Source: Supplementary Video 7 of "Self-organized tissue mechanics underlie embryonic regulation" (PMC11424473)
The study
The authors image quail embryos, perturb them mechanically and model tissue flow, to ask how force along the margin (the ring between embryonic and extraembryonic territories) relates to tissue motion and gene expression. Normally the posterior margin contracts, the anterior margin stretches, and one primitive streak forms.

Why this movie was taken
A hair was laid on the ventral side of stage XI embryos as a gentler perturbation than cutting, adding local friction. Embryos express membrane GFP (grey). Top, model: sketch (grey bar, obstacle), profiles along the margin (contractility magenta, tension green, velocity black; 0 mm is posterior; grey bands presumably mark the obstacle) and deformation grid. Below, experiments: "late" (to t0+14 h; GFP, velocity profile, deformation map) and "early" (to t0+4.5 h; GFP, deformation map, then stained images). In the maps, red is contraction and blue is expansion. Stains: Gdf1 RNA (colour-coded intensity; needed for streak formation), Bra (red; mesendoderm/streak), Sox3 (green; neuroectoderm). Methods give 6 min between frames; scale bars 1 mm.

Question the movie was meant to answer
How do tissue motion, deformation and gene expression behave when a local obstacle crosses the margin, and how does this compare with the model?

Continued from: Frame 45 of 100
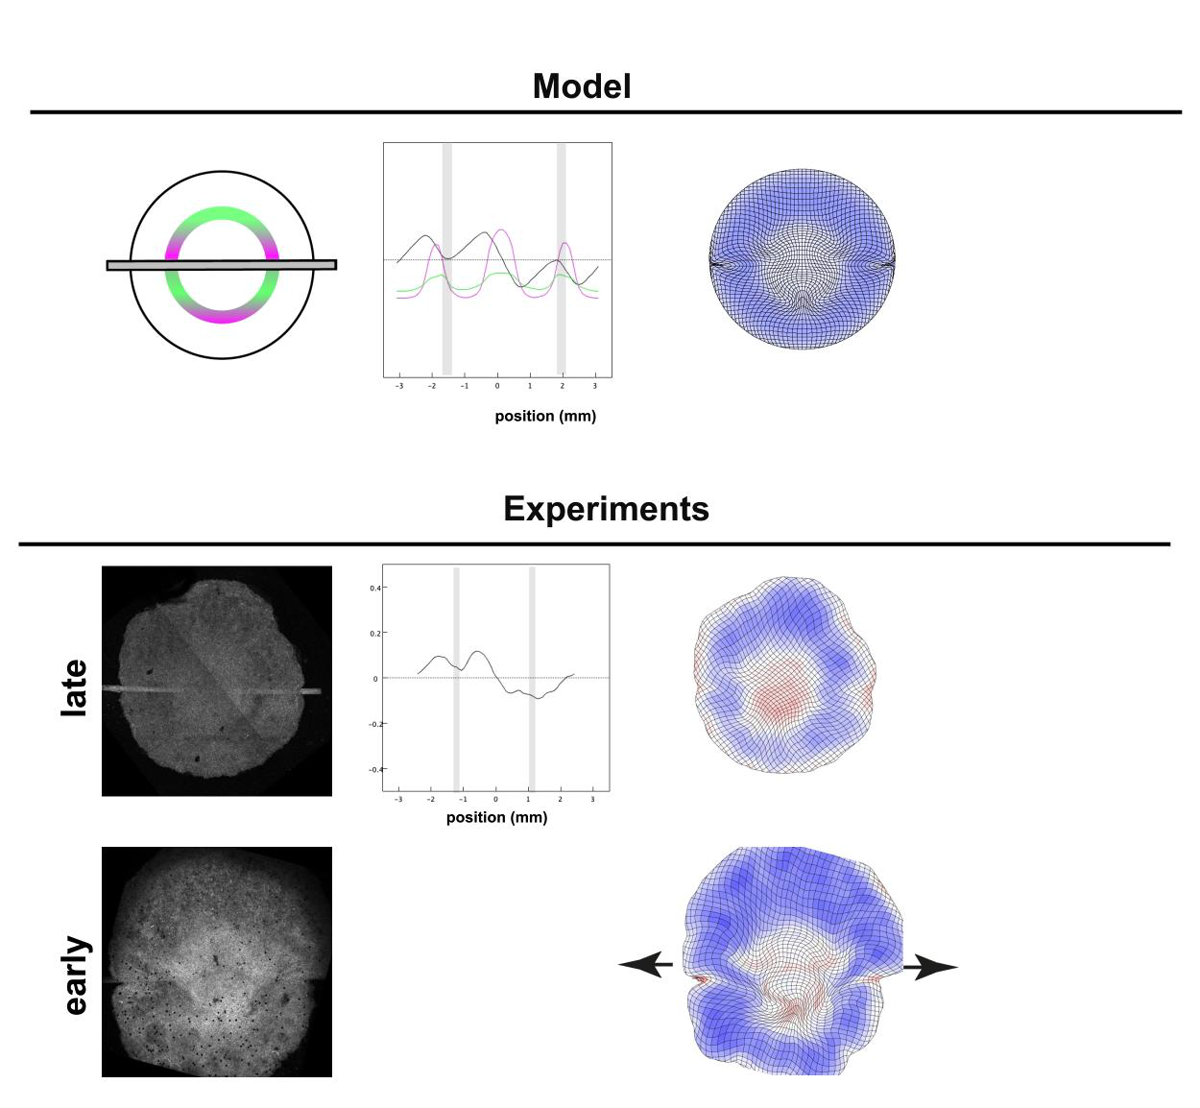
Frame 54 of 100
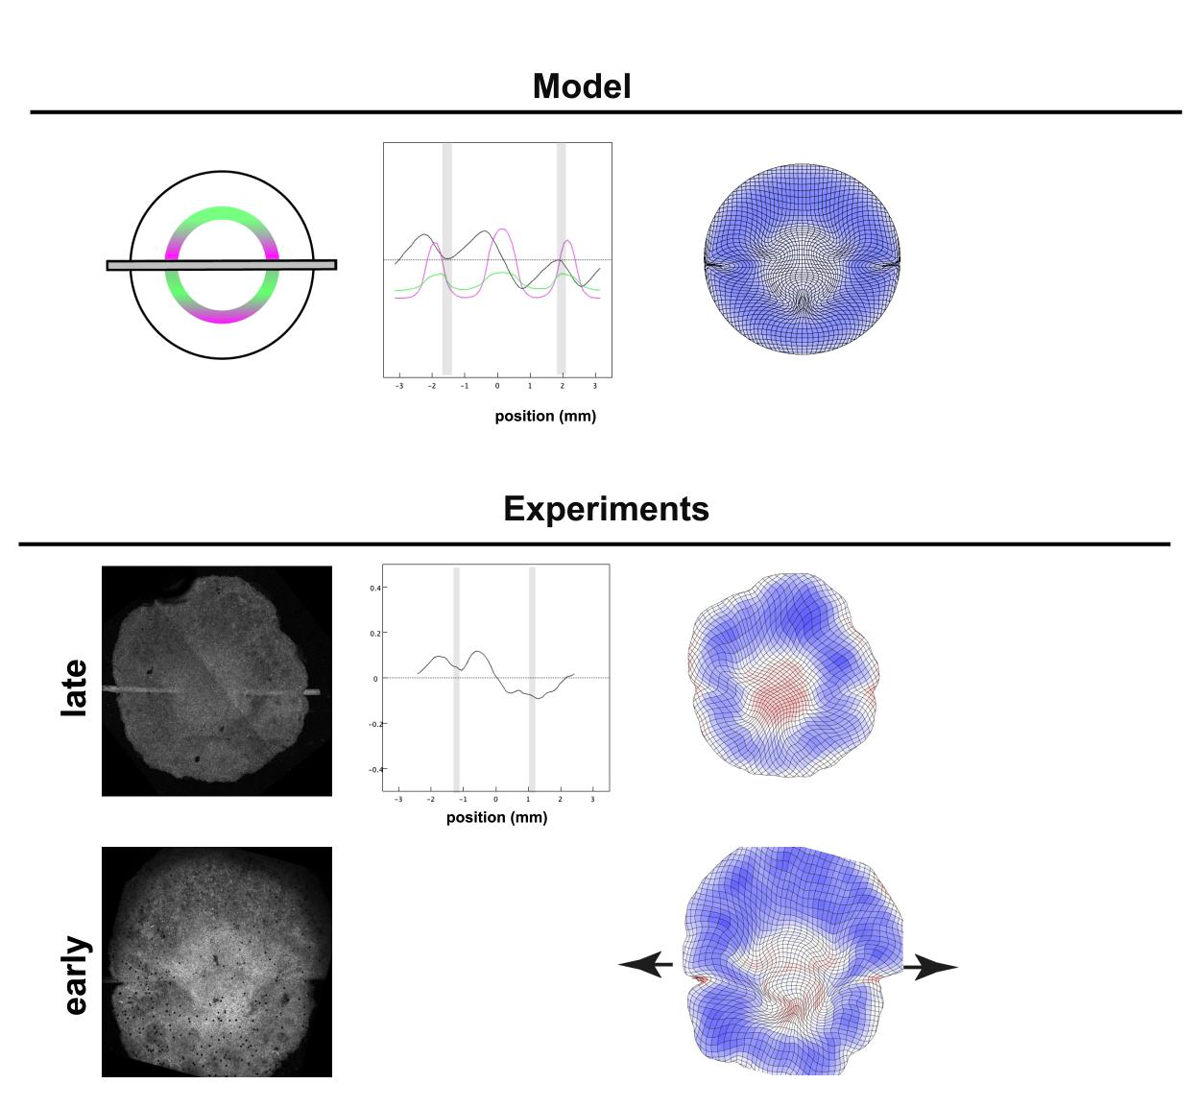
The late embryo keeps accumulating strain while its contraction remains a single central-to-posterior domain. That domain deepens slightly and reaches across the hair's line without splitting, so the hair has still not isolated a second contracting region on the anterior side. The surrounding extraembryonic tissue spreads further: the blastoderm outline widens and the anterior expansion intensifies, while expansion stays weaker where the hair crosses the periphery. Outward crawling of the blastoderm edge probably drives this spreading, with the hair's drag locally restraining it.

The velocity trace does not change over these roughly 54 minutes, even in its small irregularities. It is probably a held plot, so I would not infer a steady margin speed from it.

The early embryo's images and map are also held at their endpoint, so the persistence of its anterior patches here adds no new evidence.

In the model, the contractility peaks are nearly stable, yet the disc widens and its pinches at the hair deepen: a settled force pattern can continue to deform tissue.

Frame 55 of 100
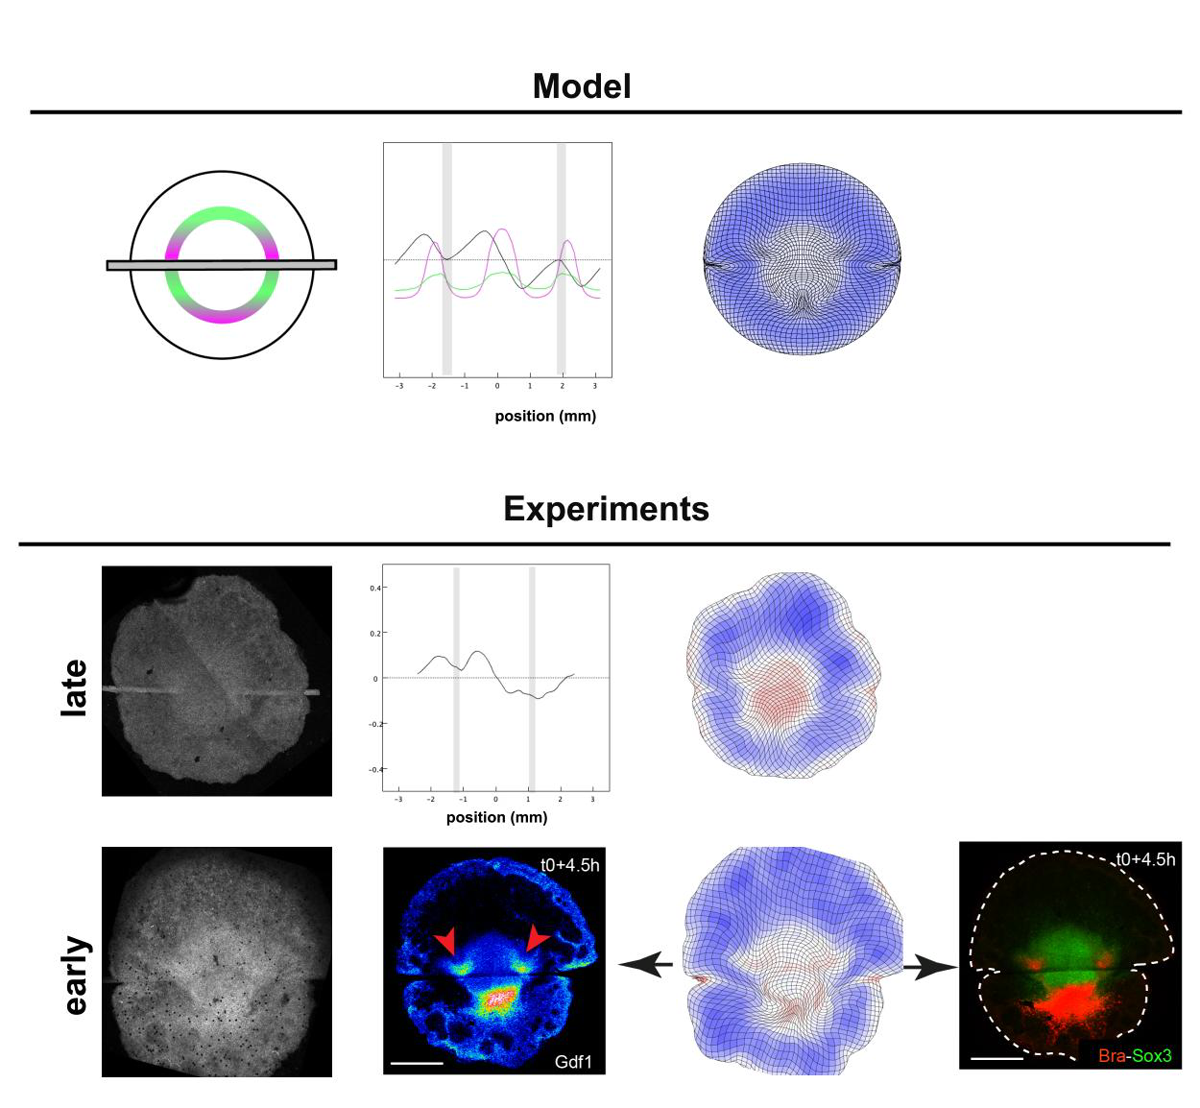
Two extra sites of streak-associated gene expression turn out to have formed in the early embryo, one on each flank just anterior to the hair, beside the strong posterior domain. These are endpoint stains at t0+4.5 h, so the genes did not switch on during this step. Small Gdf1 patches, about 1.1 mm apart, lie close to the contracting patches seen earlier, and Bra marks matching spots, weaker than the posterior Bra domain. Sox3 fills the embryonic tissue between and anterior to them and continues posterior to the hair as far as the posterior Bra domain.

Contraction and Gdf1 thus coincide at the margin, with Bra suggesting that cells there are starting mesendoderm specification. The contracted strip joining the two flanks across the midline has no raised Gdf1 and stays Sox3-positive, and Gdf1 is clear on both flanks although one had contracted less. Accumulated contraction alone therefore does not predict expression; position at the margin matters too. Mechanical feedback onto Gdf1 there would explain this, as would Gdf1-expressing margin cells piling up against the hair. General contact damage fits less well, because expression is not spread along the hair. No extra streak has formed yet.

The arrows lead from the map to these stains. The late embryo barely changes.

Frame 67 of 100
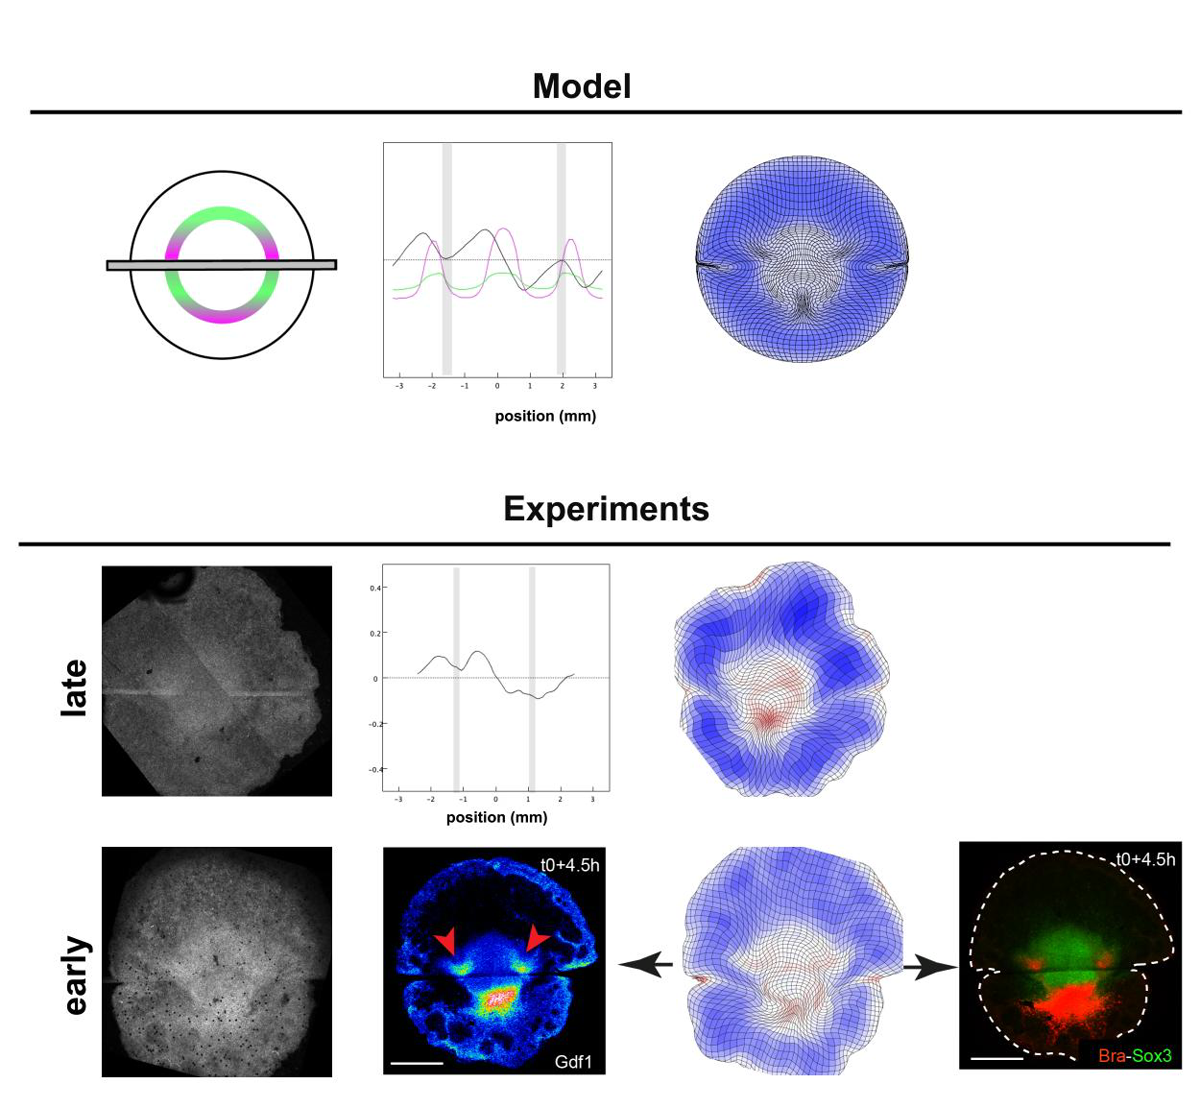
The late embryo is now concentrating its contraction into a strong posterior focus near the midline, while weaker contraction persists around and just anterior to the hair, mainly toward one flank, probably the one whose margin had lost its slow point. The late embryo's displayed motion per frame roughly doubles from the start of this interval, so these 12 frames probably span about two and a half hours, and the jump is not a burst of tissue speed. Over that time, the broad central domain gradually gives way to this uneven pattern. The anterior remnant is not yet the paired response of the early embryo. The posterior focus is where a primitive streak would normally begin, and convergence of epiblast cells there, perhaps with early ingression, probably produces it; no distinct streak is visible in the membrane GFP.

Extraembryonic tissue expands strongly and pushes inward posterior to the hair on both flanks, narrowing the posterior embryonic territory between them. The blastoderm now spreads past the imaged field, so deformation at its cropped edge is unreliable.

The model's tissue gathers into three compact sites, posterior and beside both crossings, under almost unchanged contractility peaks. The late velocity trace and early-embryo results remain held.

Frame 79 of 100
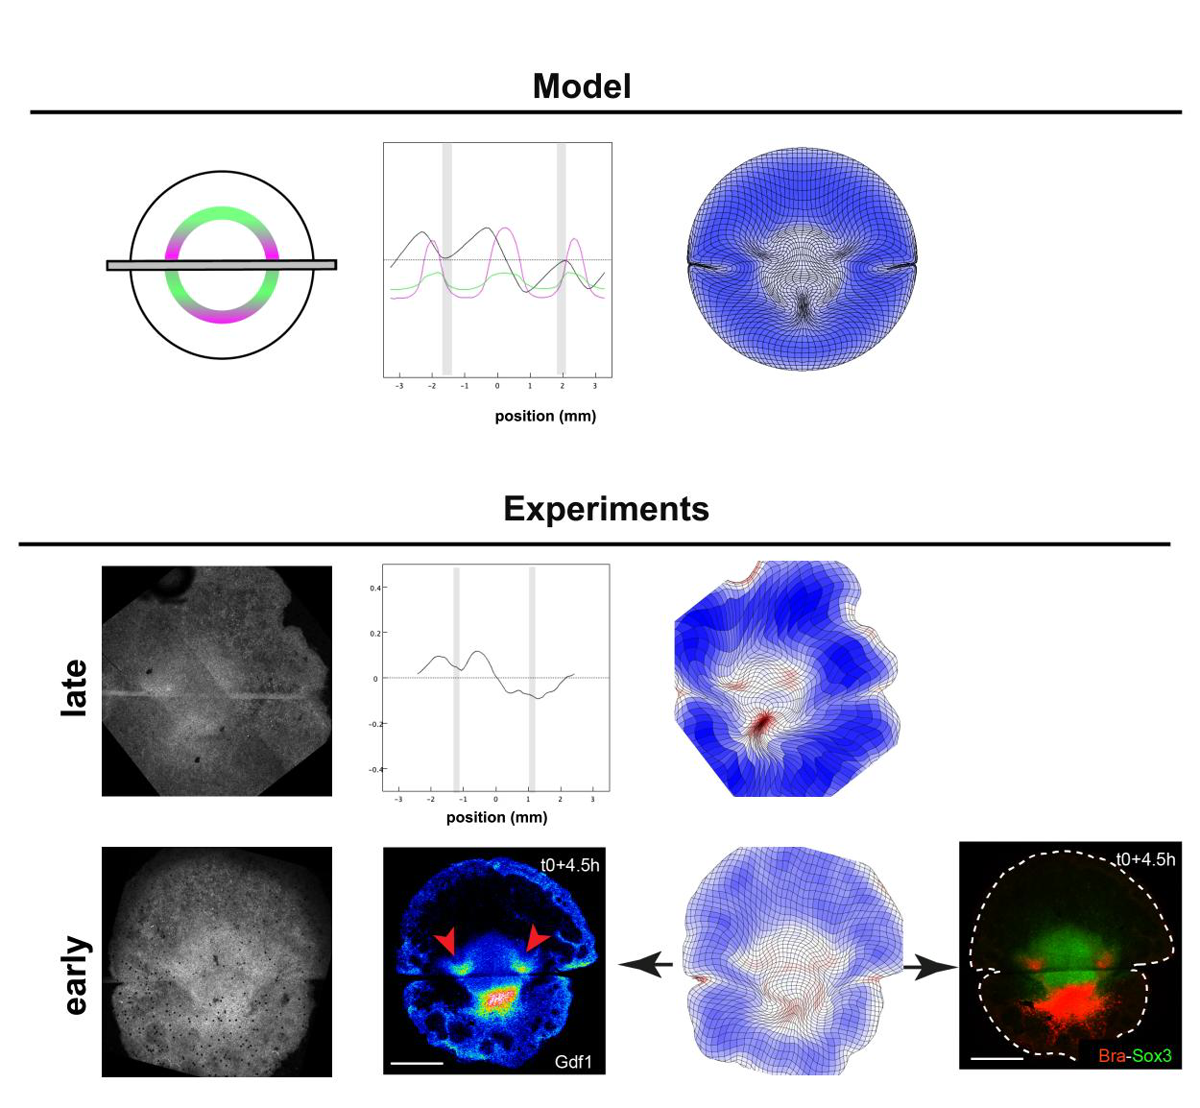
The late embryo now shows the paired response: a second contracting patch has appeared just anterior to the hair on the flank that had almost none, while the remnant on the other flank holds nearly steady as a small patch. The newcomer rises until the two are about equal, and the tissue between them loses its contraction. It lies, probably, on the flank where the hair had slowed the margin most. Drag that only weakly divided the early flow can therefore still split contraction as strain accumulates, here over roughly two and a half more hours. Passive crowding against the hair remains possible alongside feedback-driven actomyosin contraction.

The posterior focus intensifies most and lengthens into an oblique band, as expected if epiblast cells converge and intercalate into a forming streak, probably with ingression. Its tilt may reflect unequal drag on the two flanks. Membrane GFP brightens by about a sixth posteriorly, a fifth at the new patch and less at the other, while the tissue between and the anterior extraembryonic tissue stay level. Local density or thickness is therefore a better explanation than a general lighting change, although the image seam crosses the weaker patch. Neither anterior patch has visibly become a streak.

Extraembryonic expansion deepens and presses inward between these sites, much as in the model, where nearly unchanged contractility peaks keep compacting three corresponding sites.

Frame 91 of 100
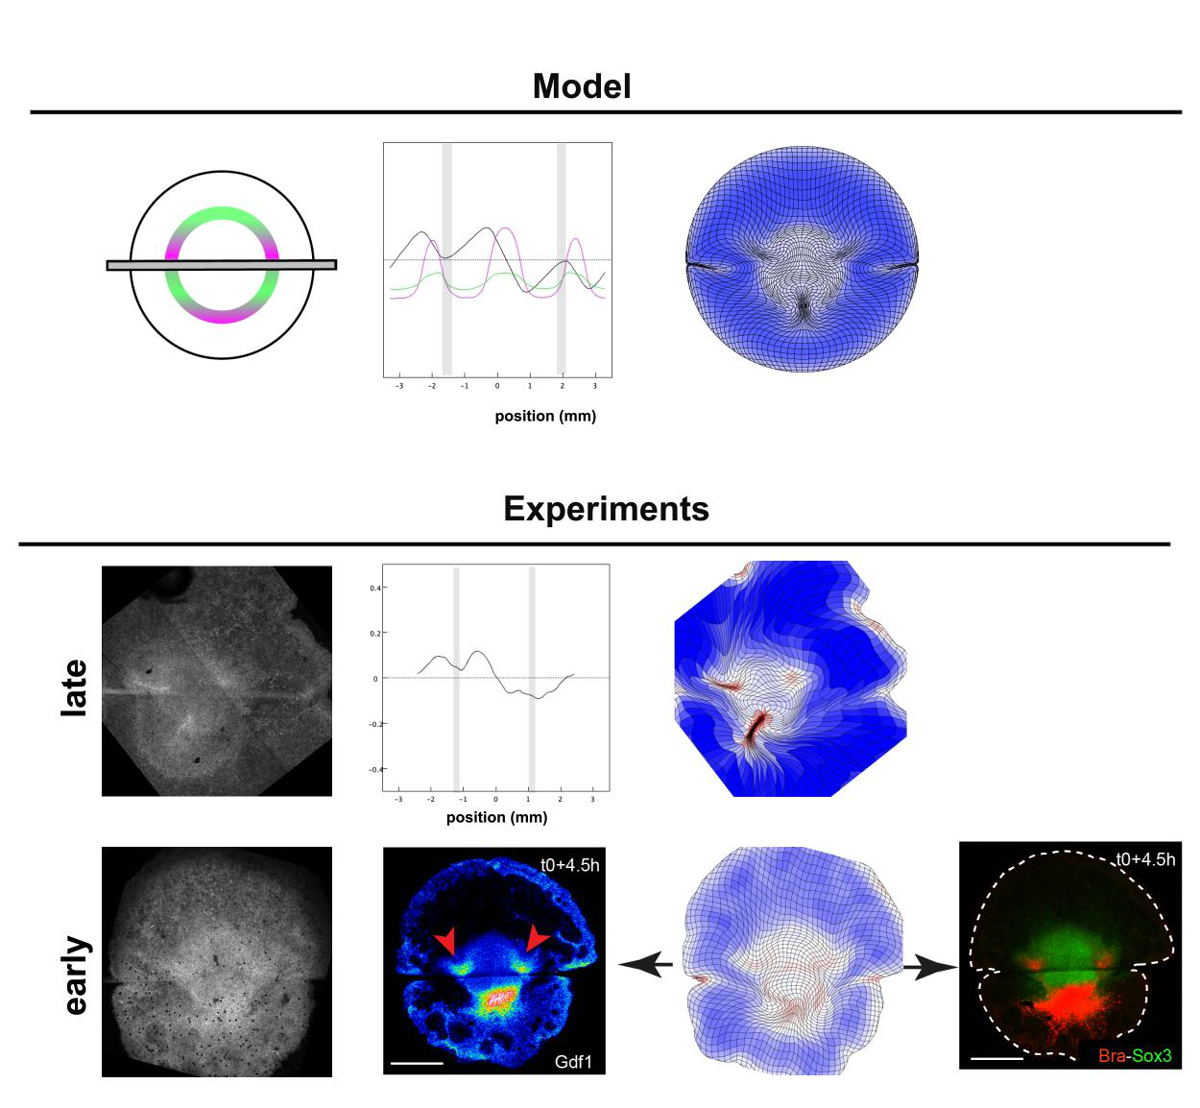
The late embryo is turning contraction into streak-like structures, the posterior one and now probably an extra one on one flank. Over probably about two and a half hours, the flank patch that appeared second has overtaken the other, intensifying and narrowing into a band that points inward from the margin just anterior to the hair. The posterior focus has also lengthened and darkened, while the older patch on the other flank weakens slightly. In the membrane GFP, a thin sharp line now runs along both the posterior band and the flank band, as a groove or a dense row of cells would give, and the third site brightens only as a broad patch. A fainter bright arc also outlines the posterior side of the embryonic territory, probably its boundary with extraembryonic tissue.

Compaction plus elongation fits epiblast cells converging and intercalating, perhaps with ingression, as in normal streak formation. Crowding against the hair may have started the extra band, and its alignment nearly along the hair leaves passive pile-up possible. The early embryo's Gdf1 and Bra at equivalent sites favour real streak initiation, but this embryo is not stained.

Extraembryonic expansion deepens around the contracting sites. The model is held almost throughout this interval, ending with two nearly symmetric flank sites, so the embryo's inequality probably reflects uneven contact or tissue differences.

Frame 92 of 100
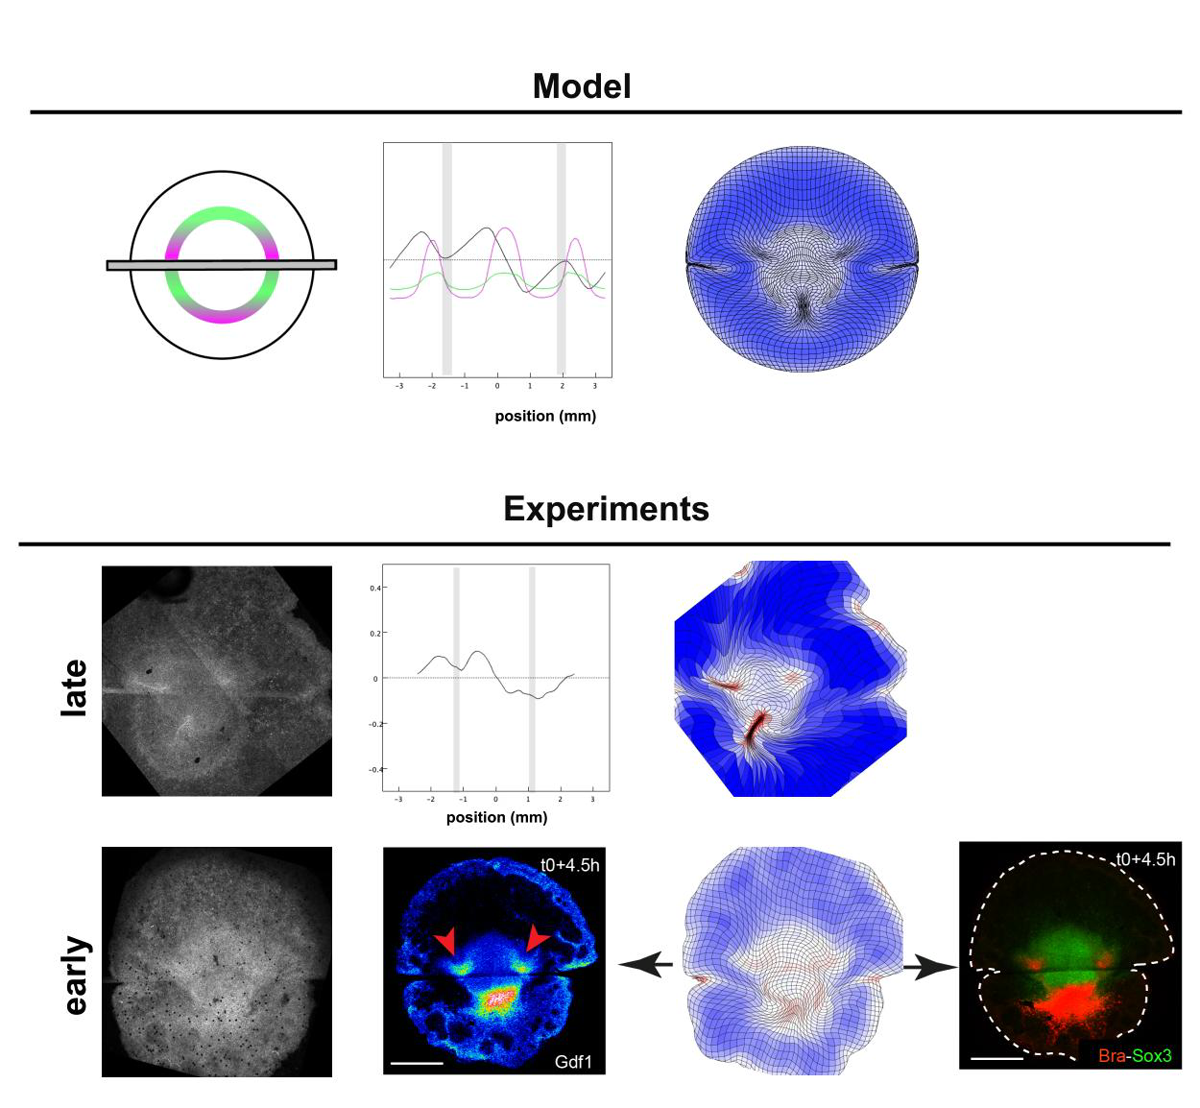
The late embryo changed little over this single step, probably about 13 min, so its streak-like sites are maturing slowly and in place, without any abrupt folding or tearing at the hair. The posterior band darkens very slightly in the deformation map, which fits epiblast cells still converging into it, probably with some ingressing. The band on one flank, just anterior to the hair, keeps its inward-pointing shape.

Membrane GFP still marks all three sites, as a thin oblique line posteriorly, a sharp line along the flank band and a broader patch on the other flank. That last patch is bright although its accumulated contraction is weak, so brightness and contraction do not match closely there. Tissue could be thickening at that site, but the image seam nearby leaves this uncertain.

The model, the late velocity trace and the early-embryo results are all held, so only the late embryo's image and map carry new information, and they cannot tell active contraction at the anterior sites from crowding.

